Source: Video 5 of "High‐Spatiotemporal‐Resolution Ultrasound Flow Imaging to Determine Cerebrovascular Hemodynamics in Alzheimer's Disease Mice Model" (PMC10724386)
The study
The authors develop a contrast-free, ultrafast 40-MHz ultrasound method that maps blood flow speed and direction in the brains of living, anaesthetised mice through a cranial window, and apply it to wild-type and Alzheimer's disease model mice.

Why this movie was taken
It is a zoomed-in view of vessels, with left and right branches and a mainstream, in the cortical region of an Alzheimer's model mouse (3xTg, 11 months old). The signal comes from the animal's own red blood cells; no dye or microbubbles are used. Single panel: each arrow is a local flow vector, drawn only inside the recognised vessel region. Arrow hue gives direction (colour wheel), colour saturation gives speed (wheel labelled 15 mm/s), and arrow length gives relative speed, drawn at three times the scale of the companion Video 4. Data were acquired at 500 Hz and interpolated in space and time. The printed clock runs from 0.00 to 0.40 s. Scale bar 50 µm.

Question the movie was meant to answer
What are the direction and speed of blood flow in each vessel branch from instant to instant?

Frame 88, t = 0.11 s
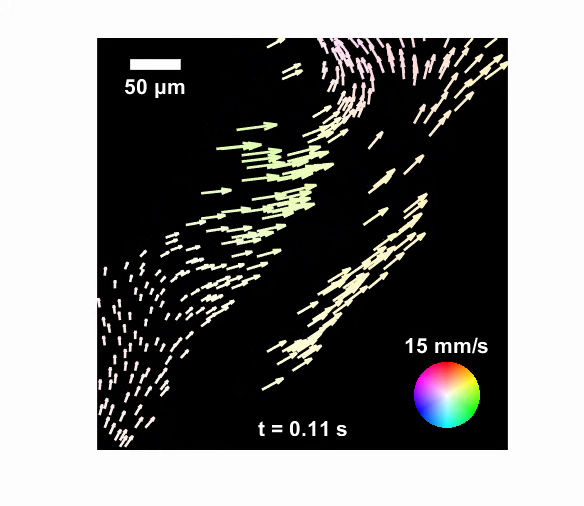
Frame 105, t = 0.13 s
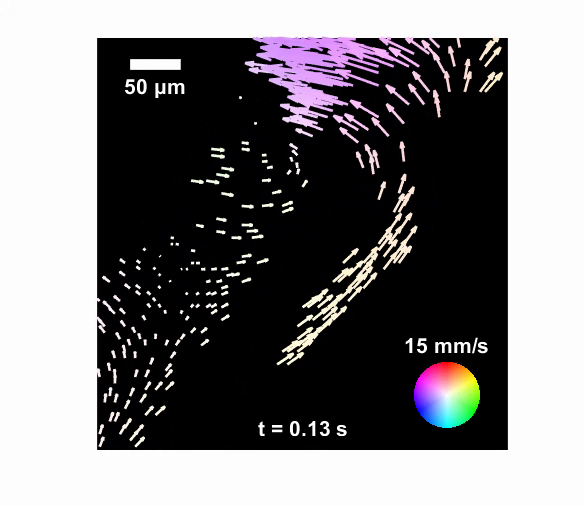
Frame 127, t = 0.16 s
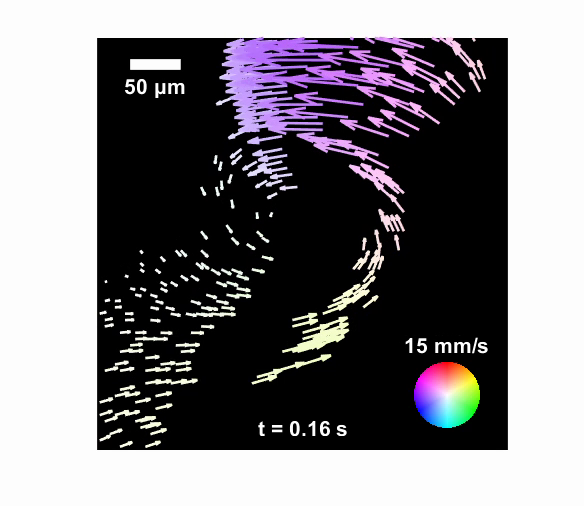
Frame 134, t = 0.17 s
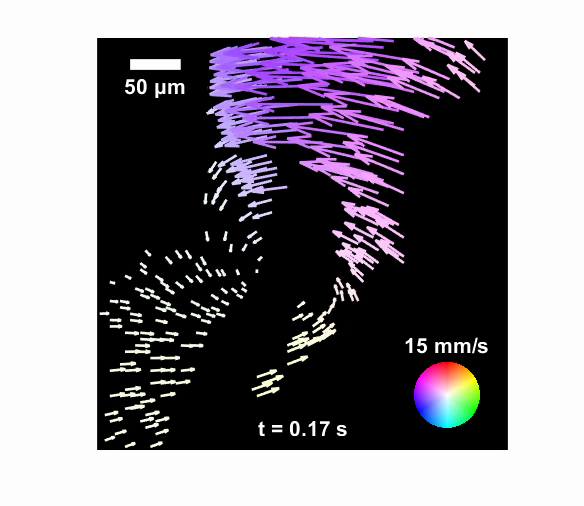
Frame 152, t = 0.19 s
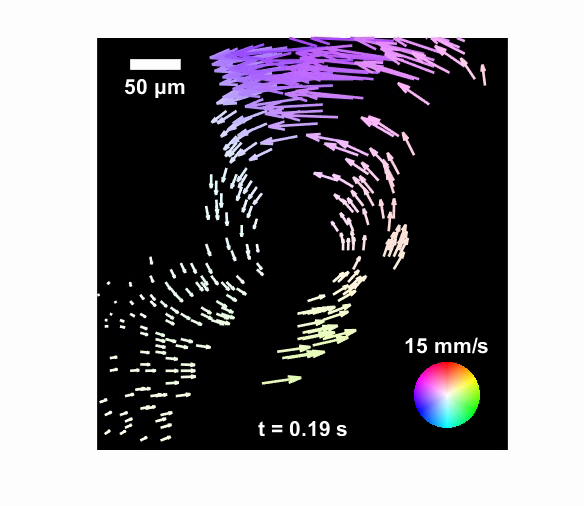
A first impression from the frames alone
A front of reversed sideways velocity descends both vessels, in the mainstream against the blood's own direction. Seen: vectors first turn toward the left-branch side beside the fork (frames 88-101). The turn then reaches the upper mainstream (110-128), middle mainstream (134-137), lower-middle mainstream (174-183) and the mainstream tip (205-210), with a partial retreat near 152. In the left branch, the same sign change passes from the fork (92-105) to the upper limb (127-152) and on to the bend and far end (about 165). The opposite-sign patch before it also descended, from the upper limb (44-62) to the bend (74-83) and far end (119-146). From the scale bar, the mainstream front covers roughly 250 µm in about 0.15 s, or about 2 mm/s. Known: vascular pressure waves are far faster, and viscous flow in a short connected tube changes nearly together. Inference: the mainstream's along-vessel flow is mostly toward the fork, so red cells cannot simply carry this front down. One explanation for both vessels is a slow, depth-progressing error in sideways tracking or interpolation. A slow shift of the imaging plane relative to oblique vessels is another. The notes described creeping boundaries only piecewise and did not link them across the two vessels.

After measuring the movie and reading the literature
Descending flow-reversal front is probably a measurement artefact
The sideways part of the measured blood velocity does flip later at deeper points along two brain vessels in one movie, but most of the reversal pulse peaks at nearly the same moment along the vessel, so the apparent moving front is more likely error in a poorly measured velocity component than something travelling down the vessels, although the cause could not be tested directly.

First, what could not be done: the decisive tests (raw 500 Hz phase data at each beam angle, a constant-flow phantom of this shape) were not available. This is one movie and two joined limbs.

Blood in a short vessel should change speed nearly everywhere at once, so a reversal creeping down two vessels at 2 mm/s, in one against the flow, would be strange. As drawn, the sign change is there in 2 of 2 limbs. Decoded from colour, sideways velocity turns leftward at 0.113 s near the top of the right limb and at 0.258 s near its tip; in the left limb from 0.107 s at the fork to 0.194 s at 240 µm. The right limb's depth component is upward in 92% of samples.

It mostly does not travel. The leftward pulse peaks at 0.166-0.174 s at 9 of 9 right-limb points between 60 and 300 µm. Lags over 60 µm are at most 6.3 ms at 19 of 19 positions; a synthetic 2 mm/s front gives 30 ms. The right tip flips in a later event shared by everything below 210 µm.

The component is suspect. Beams tilt by only ±3°, which I calculate makes sideways error 29-57 times the depth error. Velocity across the vessel exceeds velocity along it in RMS in 2 of 2 limbs. In 3 of 3 whole-brain movies sideways velocity fluctuates 3.7-8.2 times more than depth velocity and is almost uncorrelated beyond 0.2-0.4 mm. A descending front appears in 0 of 4 other movies; in Video 4 the first reversal ascends.

Evidence against me: slow runs go down rather than up in 4 of 4 limb-by-sign cases; left-limb lags are never ascending, and the earlier rightward patch peaks later with depth; in the mid left limb sideways and depth velocity agree (r 0.79-0.89), as real flow would. Displacement mismatch is impossible-looking in only 3 of 8 tests. Random smooth fields give descending runs of 200 µm or more in both limbs in 20% of runs, 250 µm in 9%, so the observed 290 and 430 µm are unusual.

Fig. 6c shows two instants and the paper reads them as physiology. Large error at small steering angles is known (PMC9781179). Seen: a sliding zero line with largely synchronous pulses. Inferred, about 65%: measurement error, not a travelling signal. The first reader was right to suspect sideways error; that it progresses with depth is not shown, nor fully excluded.

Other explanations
1. Error that truly progresses with depth (reader's explanation A): about 12%. For: 4 of 4 downward preference, drifting earlier patch. Against: synchronous main pulse; Videos 1-3 median lag zero over 139 µm, quartiles within -5 to +5 ms (25, 64 and 72 selected pairs, 5 ms sampling).

2. Slow out-of-plane shift (reader's B): about 5%. Not tested. Expected to move v as well, yet the v plots show no clear descending front. A shared sideways component exists in Video 3 (SD 0.64 against shuffled 95% limit 0.25 mm/s), is marginal in Video 2 (0.45 against 0.41) and absent in Video 1 (0.41 against 0.45); smaller than the swings here.

3. Real reversal spreading down the vessels: about 5%. For: u-v correlation in the mid left limb. Against: across-wall velocity, synchronous peaks, right-limb v staying upward.

4. Real reversal without a front, as the paper claims for the left branch: about 8%. Left-limb v does turn from up to down. Not excluded.

5. Drawing or advection of the arrow particles: about 2%. Colour is reset from the local field and agrees with arrow angle.

6. Aliasing: about 1% here; Nyquist 4.8 mm/s, |v| at most 2.45. Video 4 shows mean v 13.4 mm/s, unexplained by the stated settings.

7. Signal near the high-pass cutoff: a contributor to the main explanation, not tested. |v| < 0.4 mm/s in 15% and 31% of samples; Fig. 2c shows larger direction error at slow flow with a 20 Hz filter.

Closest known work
Nearest: PMC10724386 (source, opened): same data and reversals, read as physiology; no front and no sideways-error account.

Nearest for the mechanism: PMC9781179 (opened in passages): multi-angle vector Doppler; states that a small steering angle leads to large errors in estimated velocities. Differs: lower frequency, 10-20° receive steering, larger vessels, no apparent front.

PMC5709407 (opened in passages): mouse-embryo vector flow with ±10° tilts and transmit-receive angle pairs; reports a temporary reversal in embryonic liver, no creeping front.

PMC9039668 and PMC7509671: search abstracts only. A search for cortical flow reversals returned no descending front.

What is left as new: only that, in this one movie, a known kind of error probably makes a reversal look like a descending front.

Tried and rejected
Single 2 mm/s front: rejected by lags against a positive control. Rank-1 standing pattern: too simple; two modes suit the right limb (13 of 14 points) but not the left (6 of 15). Brain-wide sideways motion as whole cause: too small. Locating this view in Video 3: masks did not match at the estimated box, so the same acquisition is not claimed. Aliasing: v too slow here. Failed calls: 17 (axis error, fixed in 19), 20 (memory), 27 (no output, repeated at every fourth frame as 33). Weaknesses: colour threshold in Videos 1-3 drops slow pixels; the null has one kernel and 120 runs and does not test the joint downward preference. Correction: an earlier draft gave the u/v fluctuation ratio in Videos 1-3 as 4-12; the measured range is 3.7-8.2.

